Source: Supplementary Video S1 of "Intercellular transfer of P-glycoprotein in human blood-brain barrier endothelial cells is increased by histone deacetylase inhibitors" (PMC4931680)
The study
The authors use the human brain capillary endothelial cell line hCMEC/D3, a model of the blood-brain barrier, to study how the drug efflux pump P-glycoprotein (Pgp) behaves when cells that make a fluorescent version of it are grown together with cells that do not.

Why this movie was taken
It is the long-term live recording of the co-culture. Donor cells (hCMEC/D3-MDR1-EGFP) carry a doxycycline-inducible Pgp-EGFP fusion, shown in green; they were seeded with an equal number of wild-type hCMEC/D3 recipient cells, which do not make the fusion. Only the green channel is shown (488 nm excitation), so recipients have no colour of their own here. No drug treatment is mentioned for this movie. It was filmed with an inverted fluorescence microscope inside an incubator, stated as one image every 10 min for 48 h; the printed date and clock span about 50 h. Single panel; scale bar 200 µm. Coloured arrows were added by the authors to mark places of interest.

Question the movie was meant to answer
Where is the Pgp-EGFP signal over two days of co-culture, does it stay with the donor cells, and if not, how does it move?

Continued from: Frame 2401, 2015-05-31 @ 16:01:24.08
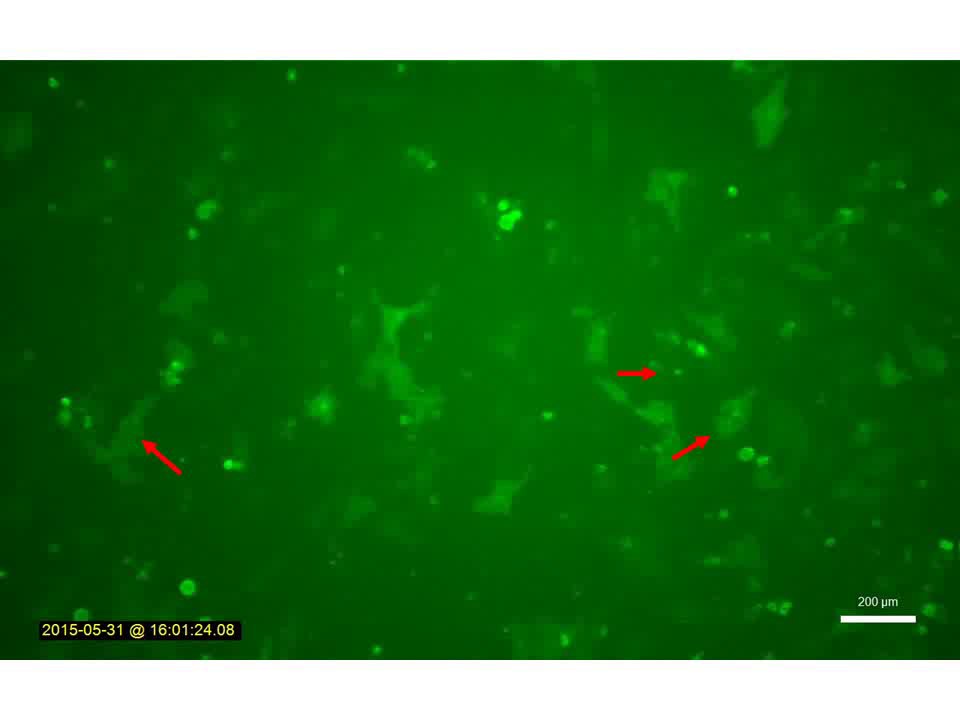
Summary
Pgp-EGFP is a multispanning membrane pump delivered through the secretory pathway, so it normally travels with its cell. Reaching another cell would require membrane transfer or uptake of shed material. Donors began sparse and mostly round (14:10, 29 May), some drifting loosely. By 16:20 many were spreading, probably through integrin adhesion and actin protrusion, which dimmed them by thinning the label. From about 18:50 they crawled, making and breaking contacts. Some divided, as in cells that cleaved at 19:20 and at 06:10 on 30 May, which probably passed the pump to daughters. Rims on round cells fit Pgp at or near the plasma membrane. The compact upper arrowed spot, present from the first frame, was passed among cells: met by a dim cell's process at 02:00, drawn up by another cell's process at 04:00-04:40, on a faint body at 11:10, alone by 13:50 and still separate at 16:01 on 31 May. At 05:30 on 31 May a tiny free particle appeared and crossed about 1.6 mm in 80 minutes, probably carried by the medium. Rounding, respreading and clustering continued to the end, without a visible confluent monolayer.

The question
The movie answers partly. Most Pgp-EGFP signal stays with fluorescent cell bodies and moves as they crawl or divide. Some leaves cells: the free particle shows extracellular material drifting past cells, and compact spots are picked up, tugged and released at cell surfaces. The lower-right cell carried a central spot at 07:11 and 13:21, 31 May, compatible with attached or internalised donor material or with its own endolysosomes, where these cells also hold Pgp-EGFP (PMC8330100). Yet the upper spot parted from each partner, no faint cell clearly brightened gradually after contact, and no label visibly crossed a bridge. Sudden brightening went with cell rounding. Other work in these co-cultures reports transfer by cell contact and by vesicles taken up by recipients, with working pump (PMC8330100, PMC7602420). This movie is compatible with a vesicle route, but without a recipient marker weak donors cannot be excluded, so here transfer into a recipient and pump function remain unproven.

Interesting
The upper spot shrank in apparent width from about 24 µm to 13-15 µm and dimmed over two days. The free particle looked 10-13 µm wide, probably near the blur limit, so true sizes are unknown, but exosomes of 30-100 nm (PMC7602420) would be far smaller. I suspect a small cell or large fragment losing membrane; a membrane dye, a nuclear marker and confocal imaging would tell.

Some donors stayed round for hours, including one in the upper-middle cluster (08:30-16:01, 31 May), whereas the clearest cleavages came one to two hours after rounding. Mitotic delay, poor adhesion or death could explain this; I am sure of the duration, not the cause. A histone marker with a caspase reporter would separate these, and lower light exposure would test phototoxicity.

Rounding donors left long fluorescent strands, nearly 200 µm by 00:00 on 30 May and again at 04:40, probably retraction fibres. Elsewhere such fibres grow vesicles called migrasomes that neighbours can take up (PMC9023195); that role here is speculative. Labelled recipients would test it.

The area of intense fluorescence fell by about 70%, most of it in the first eight hours as cells spread. Division, bleaching, Pgp turnover or weaker induction may add the slower later loss. Integrated fluorescence per tracked cell, with unexposed fields and replenished doxycycline, would distinguish these.

